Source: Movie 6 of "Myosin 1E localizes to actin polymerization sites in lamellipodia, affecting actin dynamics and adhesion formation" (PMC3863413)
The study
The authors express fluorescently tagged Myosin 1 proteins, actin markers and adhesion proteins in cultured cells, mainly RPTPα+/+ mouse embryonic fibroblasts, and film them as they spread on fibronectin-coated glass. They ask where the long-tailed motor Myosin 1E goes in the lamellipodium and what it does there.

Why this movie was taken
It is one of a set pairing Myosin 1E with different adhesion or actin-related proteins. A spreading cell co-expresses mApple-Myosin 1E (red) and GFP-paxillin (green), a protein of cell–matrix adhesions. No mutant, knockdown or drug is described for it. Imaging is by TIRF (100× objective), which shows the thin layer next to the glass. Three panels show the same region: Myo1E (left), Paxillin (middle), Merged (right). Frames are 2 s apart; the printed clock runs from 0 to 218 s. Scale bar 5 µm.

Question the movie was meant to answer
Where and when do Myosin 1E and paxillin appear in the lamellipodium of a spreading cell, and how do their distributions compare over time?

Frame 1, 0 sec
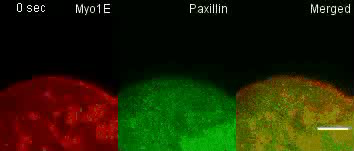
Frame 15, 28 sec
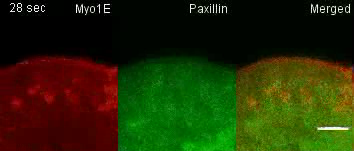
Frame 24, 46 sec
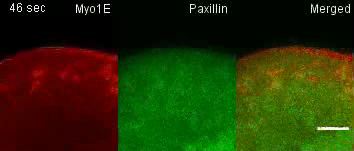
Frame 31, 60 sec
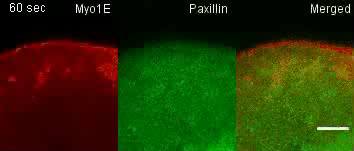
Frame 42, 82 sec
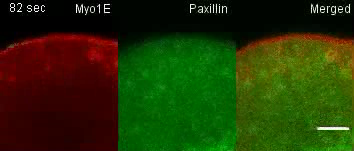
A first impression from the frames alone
Inner Myosin 1E patches form at a set distance behind the front and are replaced forward in discrete rows. Seen: patches hold their place on the glass for tens of seconds and fade while others appear 2 to 4 µm further forward, again a few micrometres behind the edge. On the right flank a new patch appears while the old one is still bright. Inference: a positional cue at the back of the lamellipodium, perhaps where branched actin disassembles or the ventral membrane first settles on fibronectin, may trigger recruitment in steps and not continuously. That would give a stepping pattern akin to row-by-row contact formation. With few patches, regular spacing is unproven.

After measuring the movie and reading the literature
Myosin dots stay put as cell edge advances
In this spreading cell, spots of the motor Myosin 1E appear behind the advancing edge, stay nearly fixed on the glass and fade while new ones appear further forward; the paper already shows this, and the spots kept no fixed distance from the edge and showed no detectable rows.

The first reader saw Myosin 1E patches behind an advancing edge that hold still, fade and are replaced further forward, and proposed a set distance and row-by-row stepping. The last two came out negative: 5 of 16 births lie in the stated 2-3.5 µm zone, and 0 of 5 row tests in four cells were positive, though loose rows would have been missed.

The patches themselves are real. Of 37 tracks well inside the margin, 29 moved 1 µm or less, and 31 moved less than half as far as the edge. Bright ones were followed for about 40 s, and new ones appeared nearer the edge, once while an older neighbour was still visible. Dots behind the edge are visible in 5 of 5 other movies opened. They are not membrane bulk: at 907 dot detections in the PM-GFP movie the membrane contrast is 0.02 against 0.39 for Myosin 1E, though that movie is confocal and not TIRF. Coarse compression blurs timing by a few seconds.

The ordinary explanation is the paper's own: stationary, fibronectin-dependent, actin-rich early adhesion puncta with FHOD1, CARMIL1, Arp3 and β3-integrin, which turn over before paxillin adhesions mature. Figure 2A and 2C-F plot the staircase of vertical stripes behind the sloping edge; Fig. S1B-D shows the same in stills, and S1E shows none for Myosin 1G; clathrin comes later (Fig. S3). In spreading fibroblasts, new paxillin adhesions were already known to appear ahead of older ones, with the lamellum boundary following them (PMC2535565).

The distance is not fixed in this cell. The belt front goes from 5.2 to 3.4 µm as edge speed falls from 7.1 to 3.2 µm/min, but birth by birth the link with speed is not significant (p=0.12). A constant lag after the edge passes would explain a shrinking belt. It fits better than a fixed distance in one of four cells (CARMIL1: rms 0.64 against 1.32 µm, green), ties in two (this one and β3), and fits worse in one (FHOD1: 1.44 against 0.35). Late CARMIL1 puncta also merge with the rim. So the lag is a weak lead, and a cue at the rear of a narrowing lamellipodium remains possible.

What triggers a punctum is untested here: no perturbation and no marker of the lamellipodium's rear. The core finding is in the source paper; its distinctive additions are not supported.

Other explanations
1) Fixed positional cue: favoured in 1 of 4 cells (FHOD1, near-constant speed), against it in CARMIL1; in the main movie 5 of 16 births are in the stated zone and the belt front falls from 5.2 to 3.4 µm. A cue at the rear of a lamellipodium that narrows as the edge slows is not excluded. 0.25.
2) Row-by-row stepping: 0 of 5 channel tests; loose rows not excluded. 0.1.
3) Carriage by actin flow: a few µm/min of rearward slide over 20-40 s would give over 1 µm; no track moved more than 1.43 µm and the median slide is near zero. Actin flow itself was not measured here. 0.05.
4) Endocytic sites: Fig. S3 shows actin spots before and apart from clathrin; Myosin 1E with clathrin was not imaged. 0.05.
5) Membrane folding or thickness: PM-GFP shows essentially none of the dots, but that movie is confocal, so TIRF-specific closeness to the glass is not fully tested. Fig. S1E Myosin 1G, a membrane-binding myosin, lacks dots in TIRF. 0.03.
6) Codec artefact: refreshes seen at frames 5, 7, 15, 46; births lie at frames 2-35, with 4 of 16 at frames 13-14, so timing is affected, existence is not.

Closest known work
Nearest: PMC3863413 (source, opened): same puncta, stationary, transient, behind the tip, and plotted as staircase kymographs. Left as new here: only measured birth distances, a negative row test, and a weak lead on distance against edge speed.
PMC2535565 (opened passages): 194 new paxillin adhesions in 8 spreading cells all appeared ahead of the older adhesion line, and the lamellum boundary then advanced to them. Same stepwise forward replacement; differs in marker, and there adhesions set the boundary.
PMC3206032 (opened passages): ventral actin/integrin waves independent of the edge, with stationary integrin speckles; location and propagation differ.
Abstracts only: PMC4846324 (Dab2 not recruited to β3 clusters on RGD-glass), PMC6425032 (myosin 1e/1f at Fc-receptor adhesions).
Not available: Choi 2008, cited by the source (PMC2827253 tried from memory).

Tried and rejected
First tracking pass mixed rim signal with patches (many 'births' at about 1 µm); births within 1.2 µm of the edge were then dropped, which also hides any real births at the rim. Delay CVs of a check were not used because 9 of 17 main-movie births have unknown edge passage; the 8 known ones have delays of 6-50 s and include a probable rim event at 6 s, which is not tight. Rear 'births' in FHOD1 and β3 come partly from inner structure, and FHOD1 births even correlate negatively with edge speed (-0.40, p=0.015). Paxillin contrast at patch sites was raised (4.8 against 0.6 at shifted sites), contrary to the movie legend's 'not visible' but in line with the text's partial overlap; bleed-through or colour compression is not excluded.

